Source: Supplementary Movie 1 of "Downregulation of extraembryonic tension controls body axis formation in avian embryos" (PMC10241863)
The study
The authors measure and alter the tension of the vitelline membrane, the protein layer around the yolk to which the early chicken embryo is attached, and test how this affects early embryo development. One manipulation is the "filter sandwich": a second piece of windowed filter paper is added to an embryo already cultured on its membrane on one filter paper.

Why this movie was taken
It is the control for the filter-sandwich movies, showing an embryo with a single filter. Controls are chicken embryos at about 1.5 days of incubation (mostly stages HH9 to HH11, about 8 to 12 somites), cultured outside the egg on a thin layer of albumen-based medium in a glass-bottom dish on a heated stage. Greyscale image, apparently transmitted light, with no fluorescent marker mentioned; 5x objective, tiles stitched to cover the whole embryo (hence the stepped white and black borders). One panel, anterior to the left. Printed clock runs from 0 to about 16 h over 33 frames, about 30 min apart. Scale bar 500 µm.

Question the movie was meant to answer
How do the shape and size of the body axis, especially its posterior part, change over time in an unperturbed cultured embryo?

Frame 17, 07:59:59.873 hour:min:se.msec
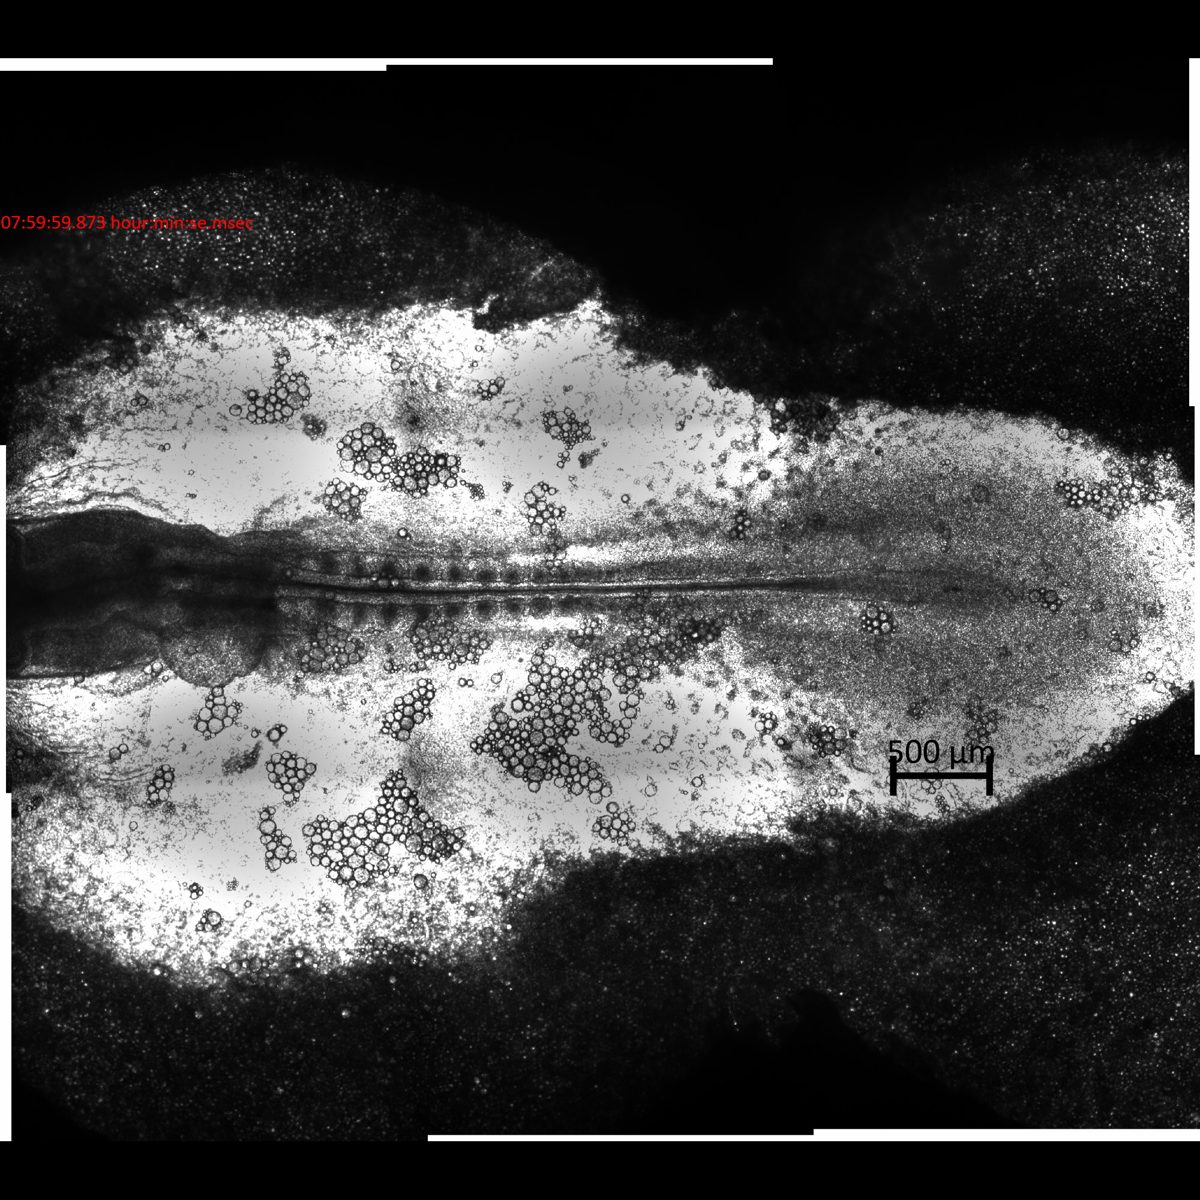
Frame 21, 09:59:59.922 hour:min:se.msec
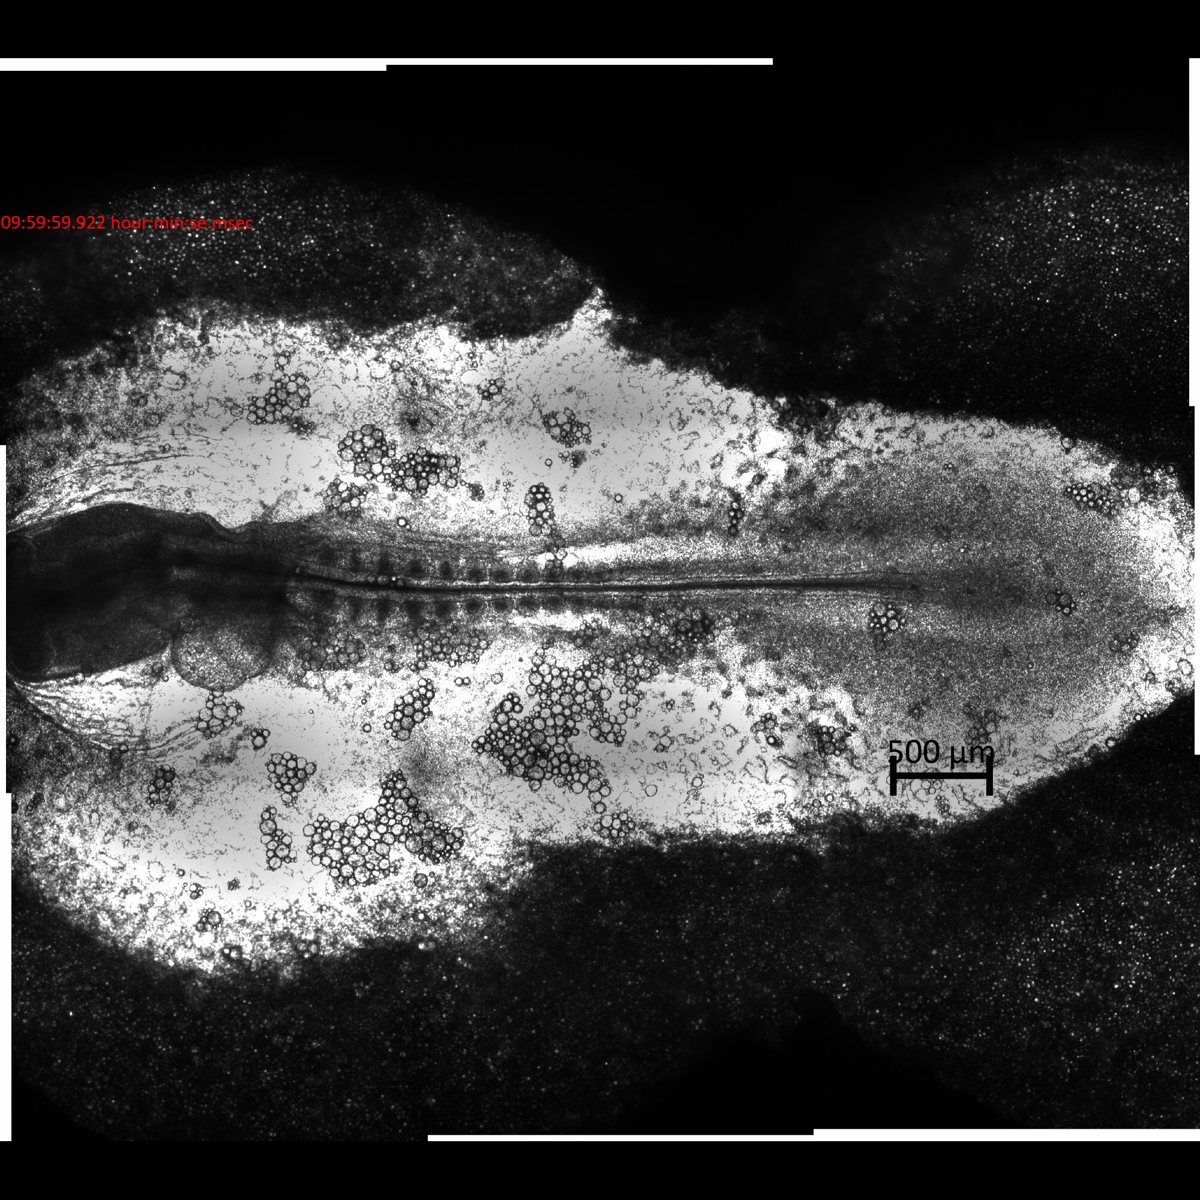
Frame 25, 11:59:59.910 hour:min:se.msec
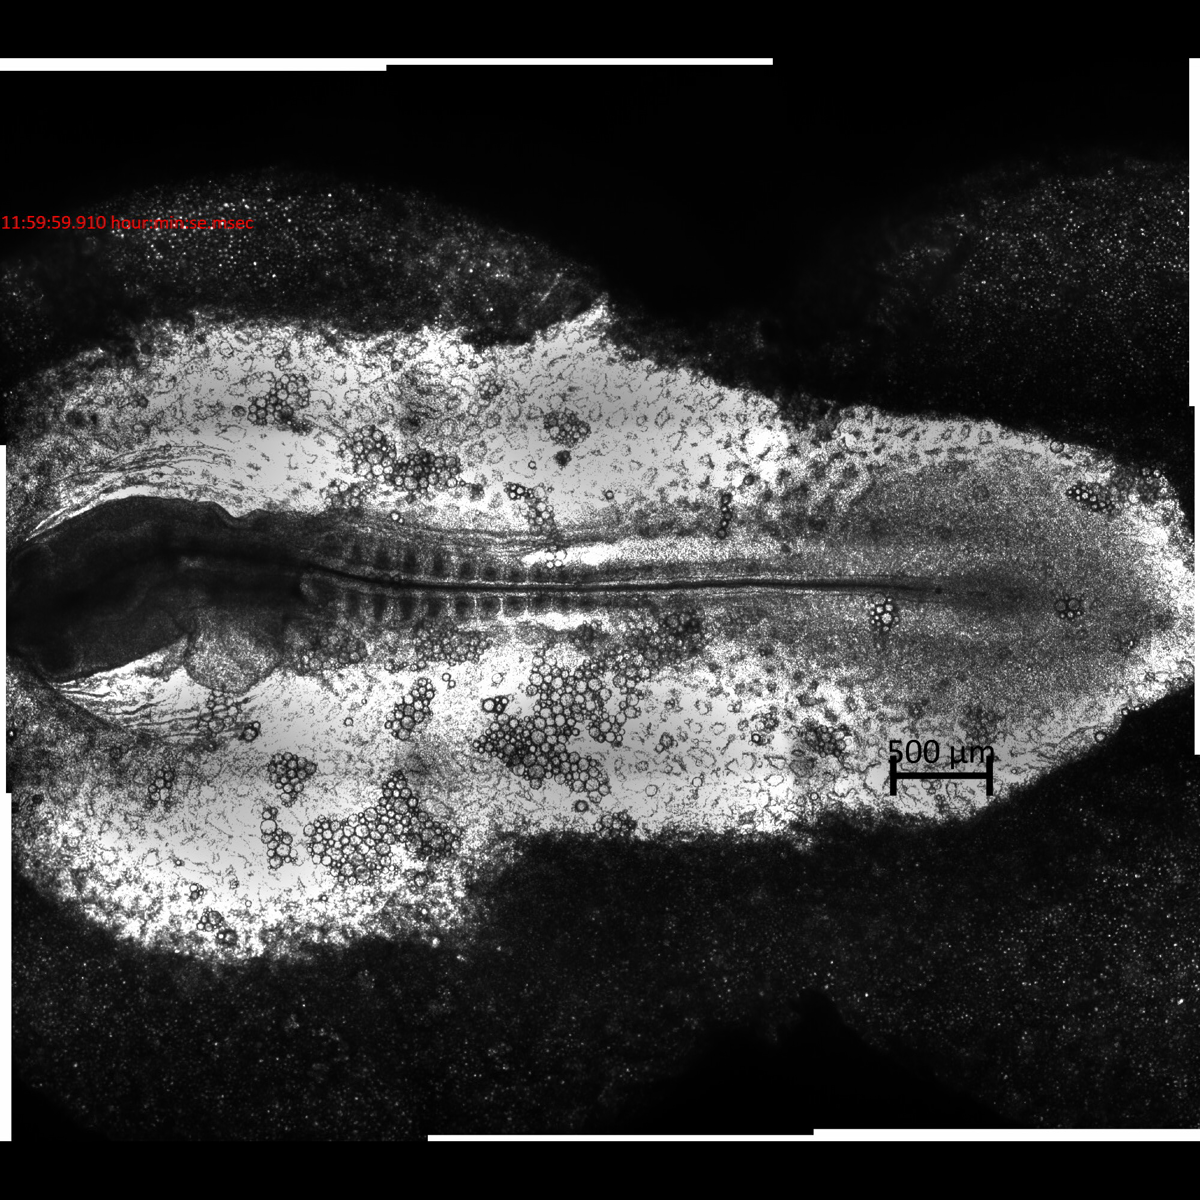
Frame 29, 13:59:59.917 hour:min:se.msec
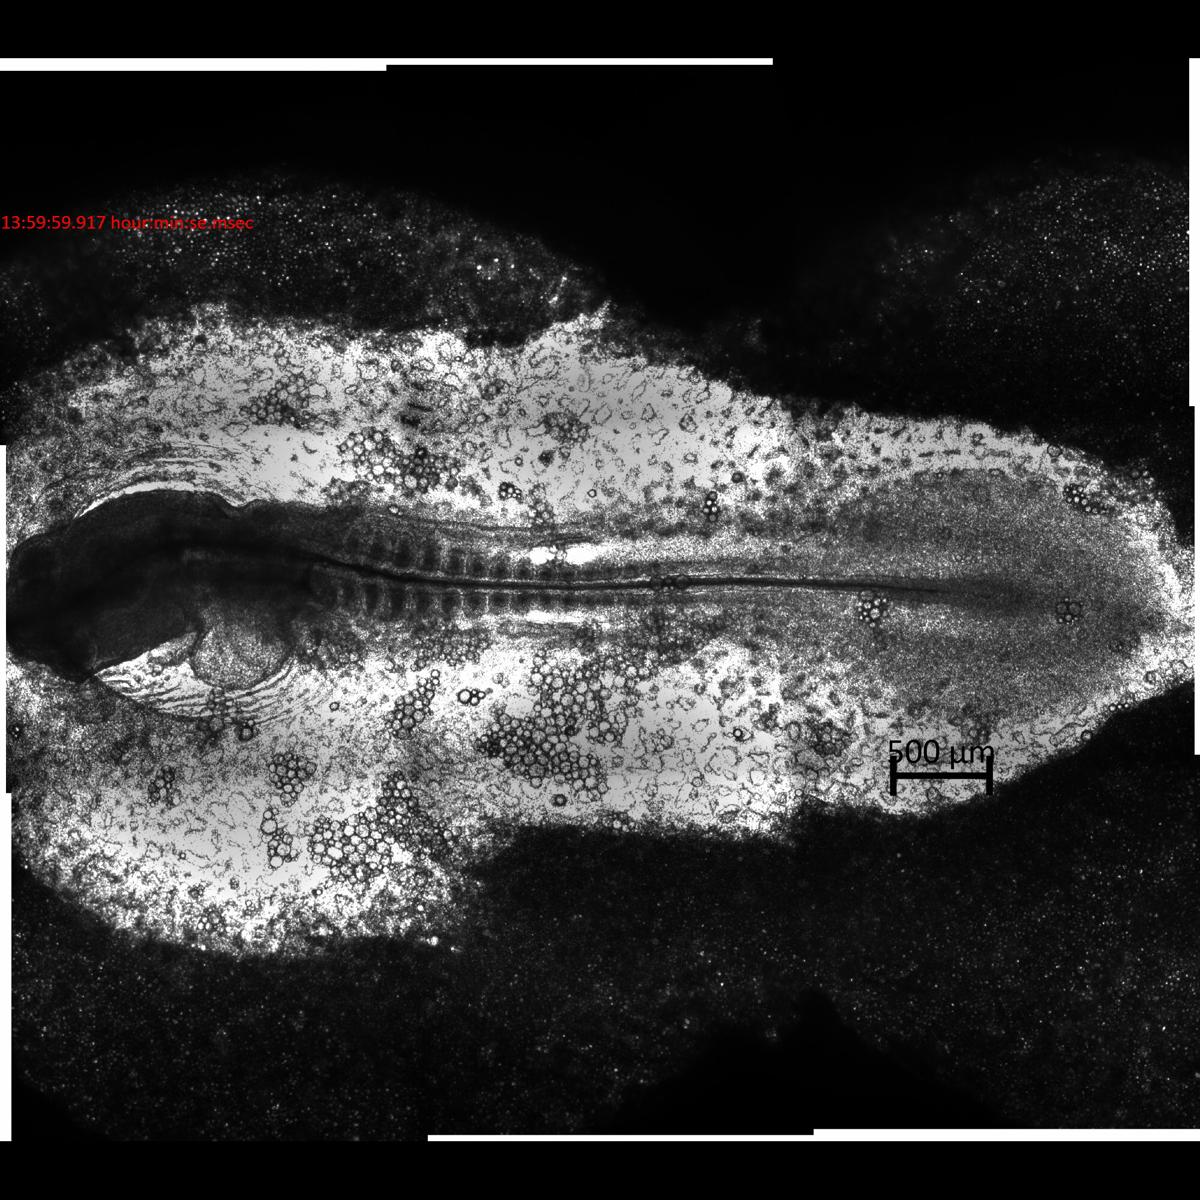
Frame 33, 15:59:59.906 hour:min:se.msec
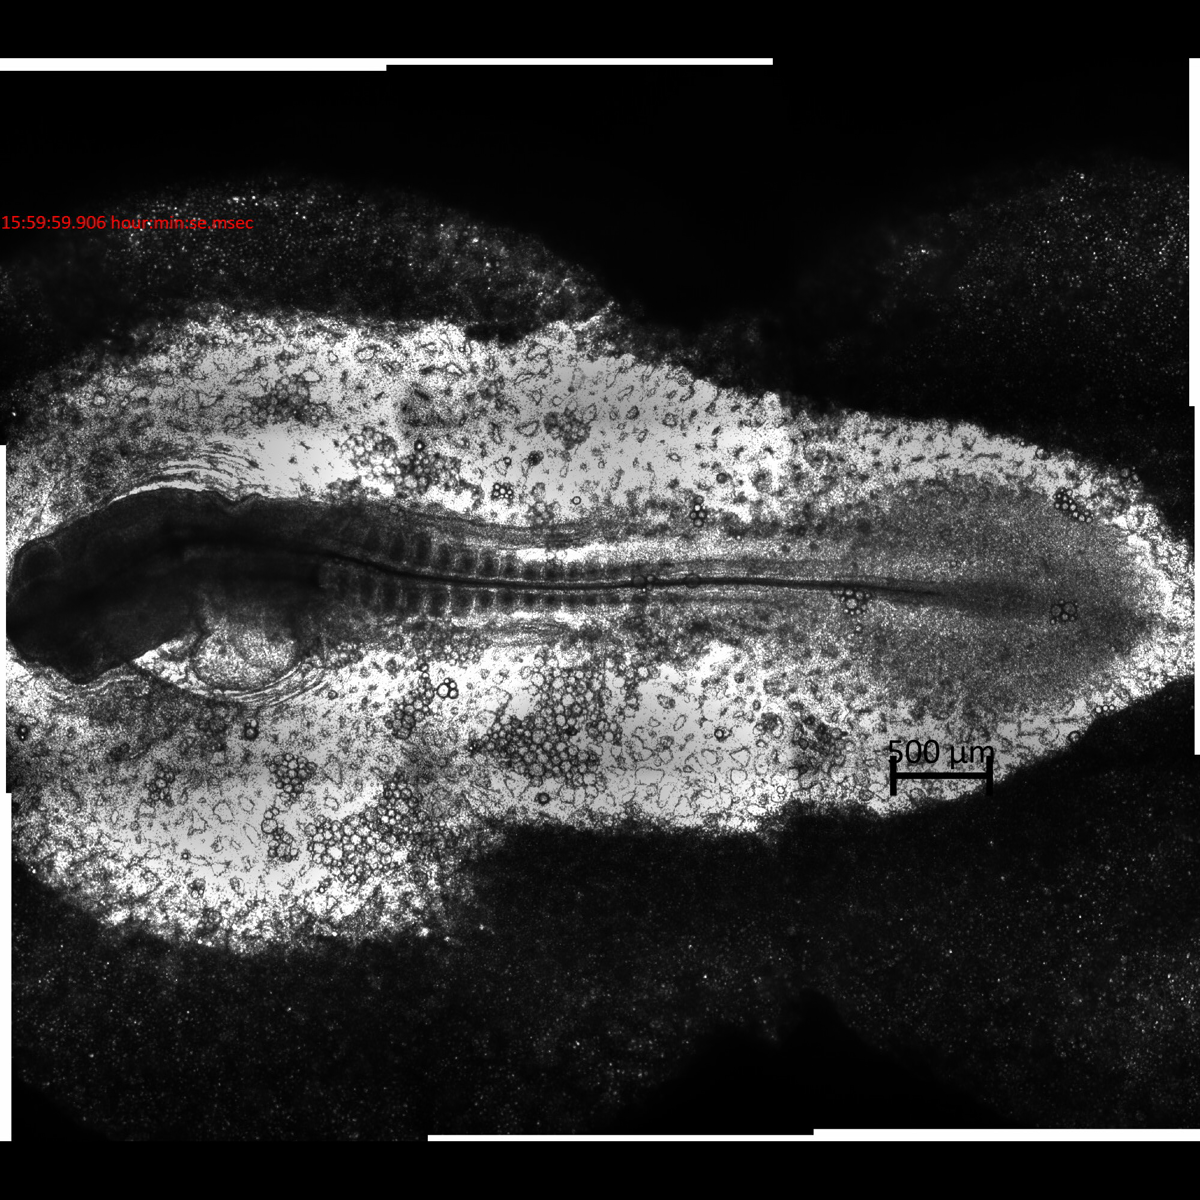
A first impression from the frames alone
Extension changes direction: the tail stops retreating and the axis, already sliding headward in front, begins to slide headward at the rear too. Seen in frames: until about 10 h the tail tissue moves tailward while the somites move headward. At about 10-12 h the groove tissue stalls, and afterwards it also slides headward behind a faster trunk, while the tail tip hardly moves. The front somites stop first and the mid-row somites keep closing on them, so shortening seems to spread from the front backwards. Inference: the rear may keep extending but meet a stiffer margin, so the extension pushes the trunk headward. Alternatively, head and foregut folding may pull the trunk. If the first is right, the membrane and area opaca set the direction of elongation as well as its amount, which bears directly on the study. Falling growth or stage drift are weaker alternatives, because displacement differs along the axis.

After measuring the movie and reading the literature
Rear of one cultured chick embryo slides headward
In one cultured chick embryo, the rear of the body moved tailward for about nine hours and then slid slowly headward together with the tissue around it, while the front of the body shortened and the head moved the other way.

This rests on one embryo, with no second control, no visible filter marks and no force measurement. The movement is real; its cause is untested.

Until about 8-9 h the rear axis retreats tailward while the trunk slides headward. The rear then slows, stops and turns: tissue near x=1040 goes from +5 px per half-hour to -1.4. The turn passes backward, from x=754 at frame 19 to x=1040 at frame 25, as the first reader saw. The tracker recovers known shifts. Droplet clusters stay still and the head moves the opposite way, so stage drift is excluded.

The first reader's picture needs widening. In frames 25-32, 868 of 970 patches over the whole rear half move headward, axis and surroundings alike. The rear edge of the pellucida retreats, so the tail end is not fixed. The shortening lies in the front half, about -1.6 to -2.2% per hour late, while the rear half hardly changes in length and the rear axis itself still stretches. I first read this as contraction of the whole sheet; that test came out against it. The rear is better described as carried headward toward a shortening front. Head flexure and turning may exaggerate that shortening in projection.

Was the trunk pushed or pulled? Continued rear stretch supports part of the reader's idea. The flank test is mixed. In front, the axis leads the upper flank at 10 of 10 positions, early and late, as a push might do. Behind x=660 it leads the upper flank at 9 of 20 and the lower at 2 of 20, and the margin gives way rather than holding. I favour the reader's alternative, a pull from the folding, shortening front, only slightly over late-culture retraction.

The sandwich embryo does not settle it: trunk headward early, rear nearly still, but flanks moving with the trunk. Neither other movie shows the reversal (0 of 2).

The source text and figures I read do not report it. Fig. 1a shows rear flow tailward; Fig. 3d measures control elongation at 6-8 h, before the turn; Supplementary Fig. 2 shows the filter set-up. The paper's conclusions are unaffected. The nearest known result is rear extraembryonic tissue creeping anteriorly under probe compression. What remains new is a spontaneous case, seen once. Replicate single-filter movies with marks on the membrane, and a cut behind the somites at 10 h, would separate pull, push and retraction.

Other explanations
1. Rear axis pushes the trunk headward off a stiff margin (about 15%). Test available: the axis should move headward faster than its flanks and the margin should hold. Result mixed, static patches masked, frames 25-32. For: front axis 340-560 leads the upper flank at 10 of 10 positions (also 10 of 10 in frames 6-14 and 16-20), and 780-900 leads the upper flank at 5 of 5. Against: behind x=660 the axis leads the upper flank at only 9 of 20 positions and the lower at 2 of 20; in front it leads the lower at 3 of 9; the rear edge retreats. Rear stretch persists, and the sandwich rear is near zero while its trunk goes headward, both as this rival expects; but sandwich flanks move with the trunk (about -5 to -6 at x=500-640, frames 20-35).
2. Folding and shortening of head, foregut and front trunk pulls (about 35%). For: strain concentrates in the front half; turn starts nearer the front and passes back; flexure and turning visible from frame 21. Against: front shortening begins before the rear turns; area opaca far from the axis moves too; no force measured.
3. Loosening or retraction in late culture (about 30%). For: 200 ul medium film; opaca behind moves inward; mean brightness falls from 77 to 56, though growth could do this. Against: head and heart still develop; outer edge unseen.
4. Stage or filter drift alone: under 5%. Droplets are static and ends move oppositely. Rigid filter motion could shift the crossing time, not create front shortening.
5. Falling growth alone: about 3%; it can stop the rear, not reverse it. Remainder: mixed or other causes.

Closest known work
Nearest opened: PMC11466625 (keyword passages): when the chick axis is compressed with a probe, posterior extraembryonic tissue creeps anteriorly with minimal recoil. Same tissue and direction, but imposed. New here: a spontaneous headward turn in one unperturbed cultured embryo, sweeping backward.
PMC10241863 (source, opened): inward convergence and local flow reversal from D1; no late rear reversal.
PMC10259510 (opened, keyword passages): axial tissues push on the rear progenitor domain in cultured embryos; no headward reversal in those passages.
PMC3212891, PMC10699781, PMC9490332 (abstracts only): stage 10 stiffness, gastrulation flow, and edge-cell spreading on the membrane.
Nine searches gave no report of this reversal; several classic avian tissue-flow papers did not come up and were not read.

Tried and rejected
Whole-sheet contraction: rejected, rear half along-axis strain stays +0.1 to +0.9 %/h. 'The axis never outruns its flanks late': rejected, it leads the upper flank in front at 10 of 10 positions. Somite pitch from intensity minima: irregular, unused. Midline x=540-720: partly locked to static droplets, discounted. Rear speeds in frames 1-8: few valid matches. Clocks of the other movies were unreadable, so rates there stay in px/frame. Ruptured movie matches are poor (valid fraction 0.36-0.9), used only for direction. The 33 static patches of a check include scale bar and borders; only droplet clusters served as anchors. The mask in a check removed 162 patches and may also remove some slow tissue.

